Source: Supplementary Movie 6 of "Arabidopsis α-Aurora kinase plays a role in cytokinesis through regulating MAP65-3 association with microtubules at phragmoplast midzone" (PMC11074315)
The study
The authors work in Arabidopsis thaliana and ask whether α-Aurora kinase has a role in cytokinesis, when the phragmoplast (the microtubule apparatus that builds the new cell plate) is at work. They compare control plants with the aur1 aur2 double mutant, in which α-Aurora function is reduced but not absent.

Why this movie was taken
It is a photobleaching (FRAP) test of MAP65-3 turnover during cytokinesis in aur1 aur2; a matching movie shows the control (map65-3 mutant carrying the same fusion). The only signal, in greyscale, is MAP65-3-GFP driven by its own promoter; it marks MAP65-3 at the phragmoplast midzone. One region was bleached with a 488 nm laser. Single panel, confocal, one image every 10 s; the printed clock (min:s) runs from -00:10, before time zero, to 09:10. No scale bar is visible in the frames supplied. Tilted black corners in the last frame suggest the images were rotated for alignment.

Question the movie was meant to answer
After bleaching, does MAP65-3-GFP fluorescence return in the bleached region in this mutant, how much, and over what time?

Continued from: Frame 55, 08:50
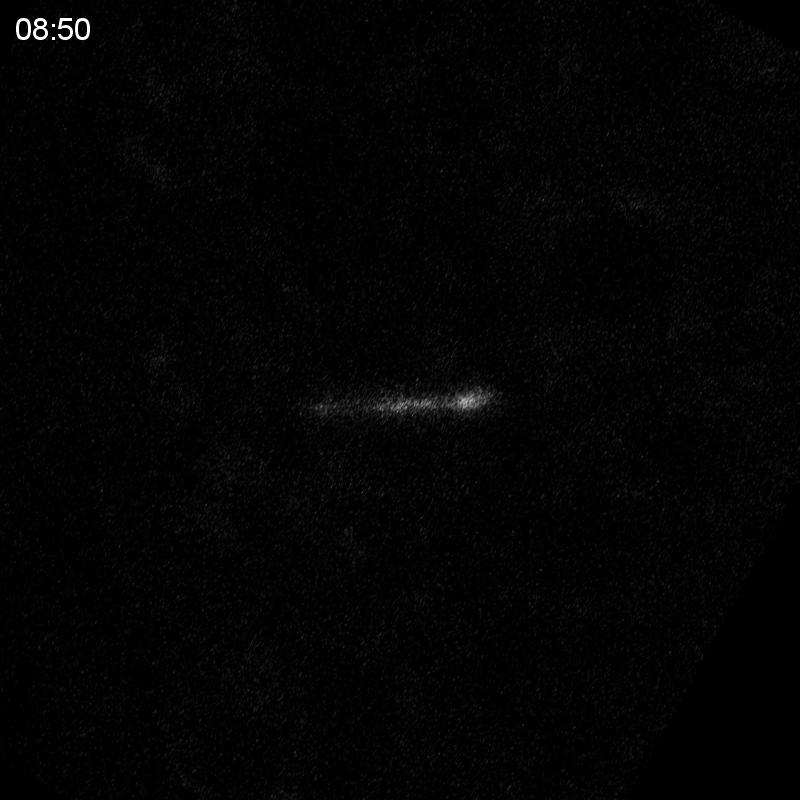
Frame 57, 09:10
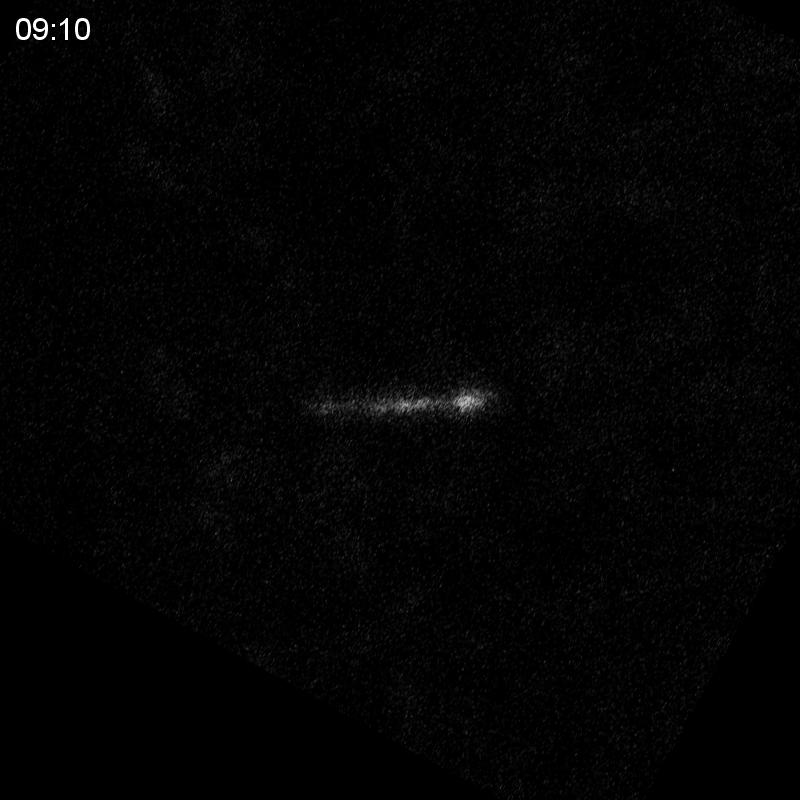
MAP65-3 at the bleached end of this aur1 aur2 midzone remains only partly replaced when the recording ends at 9 min 10 s. The dim outer stretch, labelled middle and dense far end seen at 8 min 50 s persist through the last two frames, so that pattern no longer rests on one image. This further supports a change of optical level, rather than binding and release, behind the brief filling around 8 min.

Roughly two-fifths of the lost signal is back, more at the outer edge than in the interior. The whole last image is brighter, so its small rise is not new binding. Some exchange has occurred, but dimming in the middle of the midzone and uncertain return to the original level make this only an estimate. The incomplete return over nine minutes fits a large, long-lived MAP65-3 population on its overlaps, though scarce bright unbound protein could also limit it. The control cell regained nearly as large a share within two minutes, which points to slower turnover here, though it is one cell of each kind.

MAP65-3 shows no central gap and the midzone no sustained expansion. The stage stays uncertain, since in this mutant MAP65-3 can persist in the centre after microtubules have formed a ring.

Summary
A phragmoplast builds the cell plate between two opposing microtubule sets. From other work, MAP65-3 cross-links their overlaps at the midzone and must leave old overlaps and bind new ones as the disc becomes an expanding ring. In this aur1 aur2 cell, MAP65-3-GFP formed one continuous midzone at -00:10, so reduced α-Aurora activity did not prevent its recruitment. Bleaching at 00:00 darkened nearly two-fifths of the band at one end by about 85%. Label then returned slowly and steadily, to about 13% of the loss at 02:20, a quarter at 04:40 and a third at 05:50, before flattening. The border with unbleached midzone stayed in place and softened only after about 05:00, so MAP65-3 did not visibly spread along the plate. Meanwhile MAP65-3 accumulated toward the far end, from about 03:00, forming a compact patch by about 05:00 while the middle dimmed. Abrupt changes from 07:50 to 08:50 were probably shifts in optical level. At 09:10 the bleached stretch was still dimmer than the middle. The midzone ended only slightly longer. MAP65-3 showed no central gap, but in a companion aur1 aur2 movie it stays in the centre after microtubules have formed a ring, so this does not fix the stage.

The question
MAP65-3-GFP fluorescence does return in the bleached region, but slowly and incompletely. Of the signal lost, about 10% is back at 01:10, 13% at 02:20, 19% at 03:30, 26% at 04:40, 34% at 05:50 and 38% at 07:40, with about two-fifths at the end. Measured against the unbleached midzone, the 07:40 value is nearer half, because that reference dims. Half of the recovery reached by 07:40 took roughly three and a half minutes. Slow focus drift may have inflated the later gain, since at 07:50 the interior of the bleached zone briefly looked nearly as dark as just after the bleach; the frames from 07:50 to 08:50 are unreliable. In the control movie about 37% returned within two minutes. That difference fits slower MAP65-3 turnover when α-Aurora activity is reduced, but it compares one cell of each kind.

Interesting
1. MAP65-3 returned more at the outer edge of the bleached zone than in its interior (by 07:00 about half of the loss against under a third; extreme at 07:50). The outer edge was bleached at least as deeply in the imaged section. Rim overlaps may load labelled protein while older ones keep bleached molecules. Confidence is moderate, since focus drift or slight edge movement could contribute. Bleaching rim and interior separately in z-stacks, with labelled tubulin, would test it.

2. MAP65-3 became concentrated at the unbleached end (from about 03:00, compact at 05:50 and 09:10) while a dimming pool stayed in the middle. The companion aur1 aur2 movie shows rim enrichment around persistent central MAP65-3 after microtubules have cleared there, whereas in its control MAP65-3 fades from the centre with the microtubules. This cell may be at that stage. The enrichment is fairly certain, its cause is not. Three-dimensional imaging with a microtubule marker during bleaching would decide.

3. The midzone barely lengthened in nine minutes. Persistent cross-links may slow expansion, but laser damage or a late stage could too. Confidence is low. Companion bleaching movies of MAP65-3AA and MAP65-3DD, presumably phospho-blocking and phospho-mimicking forms, suggest a link between phosphorylation and turnover: the first regained under a fifth in five minutes, the second about three-quarters in four. Measuring expansion in unbleached cells of these lines would test whether turnover sets its pace.

